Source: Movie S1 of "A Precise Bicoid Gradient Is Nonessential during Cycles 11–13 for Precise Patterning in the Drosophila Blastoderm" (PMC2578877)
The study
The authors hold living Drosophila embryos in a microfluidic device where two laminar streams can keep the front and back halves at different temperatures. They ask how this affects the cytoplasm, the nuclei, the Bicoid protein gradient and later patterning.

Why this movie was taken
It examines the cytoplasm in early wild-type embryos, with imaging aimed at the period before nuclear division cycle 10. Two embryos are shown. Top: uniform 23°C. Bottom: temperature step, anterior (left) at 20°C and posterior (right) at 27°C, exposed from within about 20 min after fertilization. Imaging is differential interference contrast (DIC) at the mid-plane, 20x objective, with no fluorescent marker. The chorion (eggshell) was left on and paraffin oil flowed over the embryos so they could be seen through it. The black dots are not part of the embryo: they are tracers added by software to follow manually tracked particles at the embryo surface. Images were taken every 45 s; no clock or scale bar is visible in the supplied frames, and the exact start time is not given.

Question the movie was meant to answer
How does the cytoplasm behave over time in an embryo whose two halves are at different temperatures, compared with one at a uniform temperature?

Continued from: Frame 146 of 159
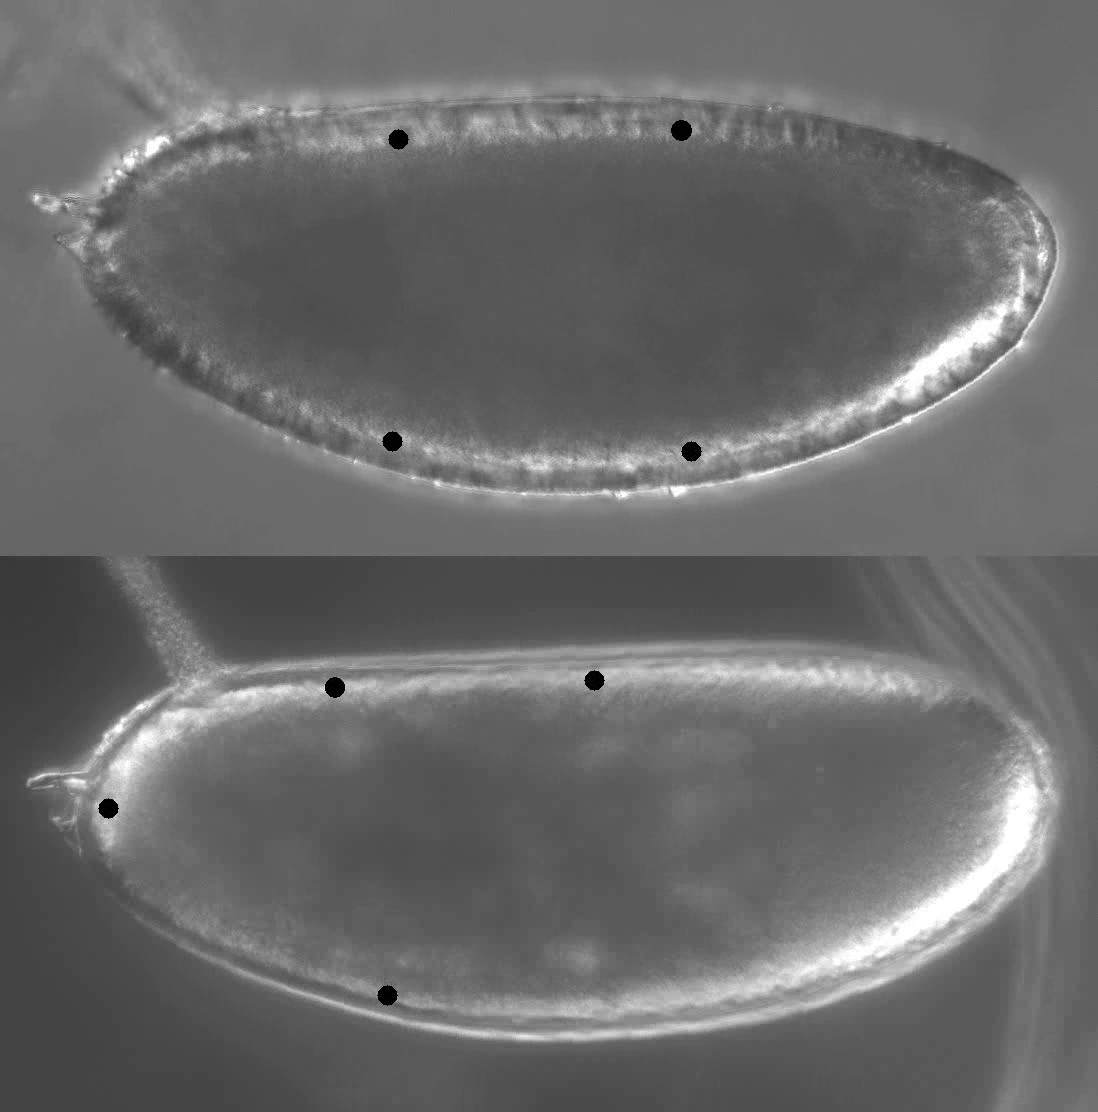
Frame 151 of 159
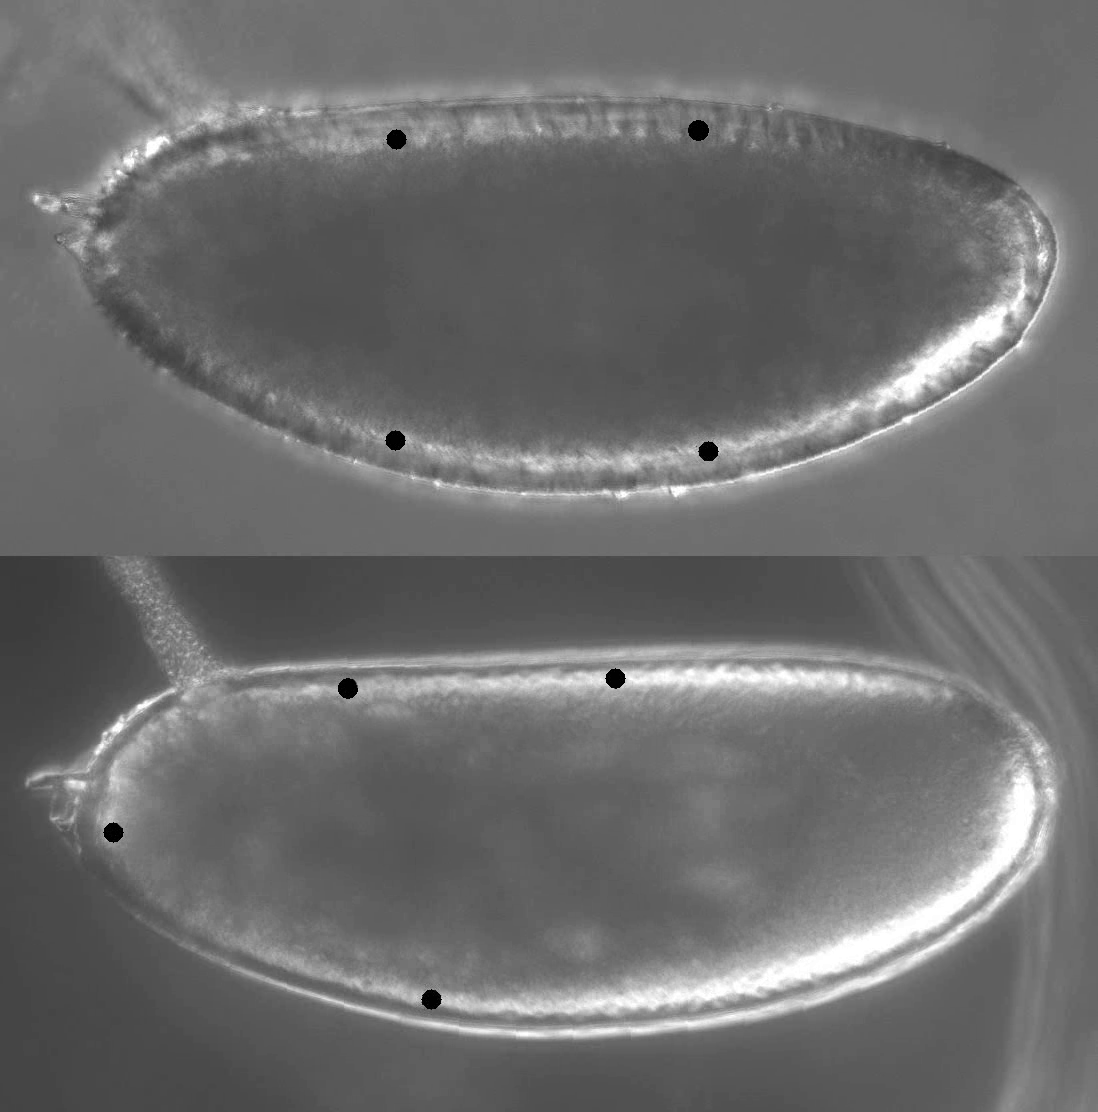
The stepped embryo's dorsal surface again contracts from both sides. The dorsal trailing particle, now in the warm half, advances posteriorly by 3-4% of embryo length in about 2 min, slowing, then turns back by 1-1.5%; surface nearer the warm pole is already moving anteriorly. Its cool partner first stalls and even slips slightly anteriorly, stretching the gap to about 31%, then moves posteriorly by nearly 3%, narrowing it to 28%. A cool surface advancing against a retreating warm one cannot be simply dragged, so cool cortex is probably beginning its own contraction as warm cortex starts its next. The lobed texture of the warm dorsal surface extends toward mid-embryo.

Ventrally, posterior motion resumes after about 1.5 min; the tracer jumps 3%, but the surface around it moves under 1%. The polar particle slips about 2.5% ventrally, supporting the return along the ventral side I suspected. Bright cytoplasm thins at the anterodorsal pole, as that outflow predicts. Yolk flow parts: about 4% anteriorly in the anterior half, while the posterior half turns back posteriorly by 1-2%, as inward surface motion from both ends requires.

The 23°C embryo relaxes mainly posteriorly, by about 2%. Its anteroventral surface spreads under 1% before turning inward; the posteroventral one may follow at the end.

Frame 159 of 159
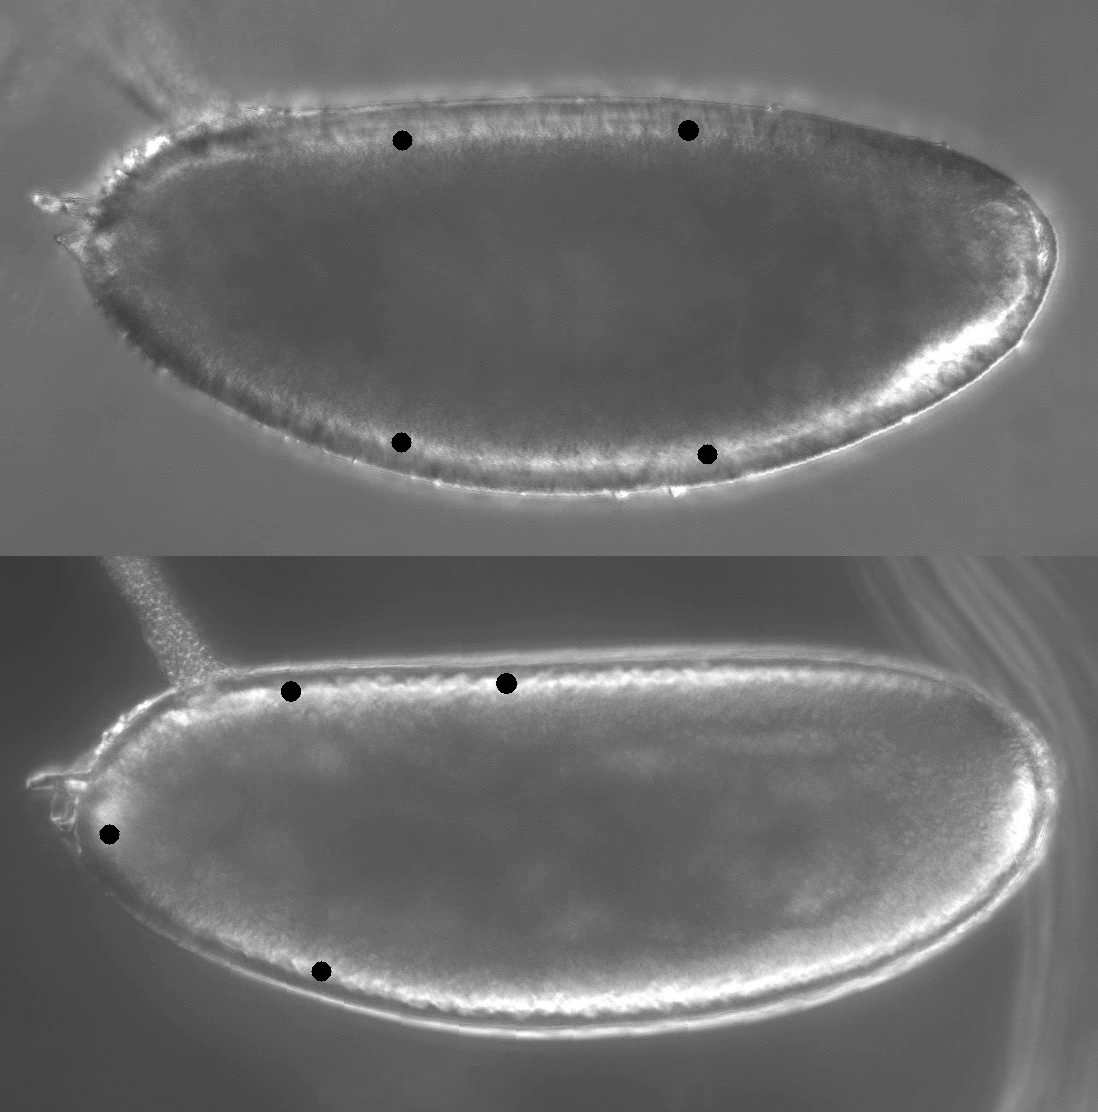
The stepped embryo ends by swinging into another anterior stroke after a brief two-sided dorsal contraction. For the first 1-2 min the cool dorsal surface still advances posteriorly by about 1% of embryo length while the dorsal trailing surface already retreats, closing their gap from 28% to about 23%. The cool surface then turns, and the pair accelerates anteriorly at nearly constant spacing, probably because cool cortex relaxes as warm cortex contracts. The ventral surface reverses from the outset and travels about 11%; the polar particle barely moves, so the ventral return I suspected stalled. Bright cytoplasm rebuilds slightly anterodorsally, while yolk in the posterior half, with its pale patches, moves posteriorly by about 7-15%, a clear internal return flow. The warm dorsal surface smooths again from its posterior end.

The 23°C embryo contracts by about 1% for 3-4 min, except posteroventrally, then its anterior side begins relaxing. Its peripheral patches become finer again. A texture that has twice risen and fallen fits reorganization with the cell cycle better than a single arrival of nuclei.

Across the movie, uniform temperature gives roughly balanced pulses, whereas the step gives repeated end-to-end sloshing in which every turn starts at the warm end, probably because the halves cycle out of phase.

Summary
The early Drosophila embryo is a syncytium. In other work, cortical contraction toward mid-embryo in cycles 4-6 drives a poleward internal return flow that spreads the nuclei (PMC10645513). Neither nuclei nor myosin is visible here.

Over about 118 min, the 23°C embryo pulses. Both halves converge strongly at first (about 10 min within 0-15 min), then contract and relax more gently, usually by 1-5% of embryo length per half, while the yolk moves oppositely. Opposite flows largely cancel, despite some asymmetry (23-31 min).

The 20/27°C embryo loses this symmetry within 15 min. Its surface then sloshes from end to end, the tracers running posteriorly at about 15-23, 38-49, 58-64, 79-86 and 104-112 min and anteriorly in between, often by 10-20%. Each reversal starts at the warm end and reaches the anterior fifth about 4-8 min later. Brief two-sided contractions (49-55, 64-68, 86-93 min) and partings toward both poles fall in these gaps. Yolk-poor cytoplasm collects toward whichever pole the surface flow approaches, while the yolk interior moves oppositely, a measurable return flow. It is still sloshing at the end.

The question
The movie answers the descriptive question clearly for these two embryos. Uniform temperature gives roughly mirrored, small pulses; the step gives repeated, reversing end-to-end flow that sweeps from warm to cool. The contrast shows in frames 21-32, 52-66, 74-80, 92-106 and 116-131; by frame 99 all four stepped tracers lie in the cool half, so warm motion must be read from surface texture.

It answers the mechanism only partly. Warm-first reversals and opposed surface motion (frames 66-74, 85-92, 151-159) favour two halves contracting out of phase, but mitotic timing is unseen and dragging may contribute. In the same study's histone movies, at a later stage, nuclear contrast changes nearly together at 23°C but sweeps from the warm to the cool pole under the step, which supports this reading. There is one embryo per condition, tracking is manual, and one ventral tracer jumps about 10% of embryo length off its surface at frames 73-75. Effects on Bicoid or patterning are not tested.

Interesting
1. The stepped surface reverses with a period of about 15-25 min (mean 21), whereas 23°C pulses recur about every 15-22 min early but every 10-13 min late. The periods thus part mainly late; coupled halves might skip or merge pulses, or slow flow might integrate them. Confidence is low. Test: image Cdk1 activity and myosin in both halves with dense automated tracking.

2. The dorsal stepped tracers end about 7% and 23% of embryo length anterior to where they began. The ventral ones end further anterior still, but the larger value (42%) includes the 10% tracking jump, and later overshoots run the other way. Sloshing may ratchet surface material toward the cool pole. Confidence is low to moderate; the final stroke's phase also contributes. Test: photoconvert cortical patches and reverse the step.

3. The 23°C peripheral cytoplasm turns patchy along both halves at once (about frames 110-118 and 140-151), then finer. The warm dorsal surface of the stepped embryo turns lobed at similar times (109-120, 145-153), starting near the warm end and extending toward mid-embryo, while the cool surface stays smooth. Cortical organization may follow the local cell cycle, perhaps with nuclei nearing the warm cortex first; focus changes near frames 107 and 146 are a caution. Confidence is low to moderate. Test: combine histone and microtubule markers with DIC z-stacks.

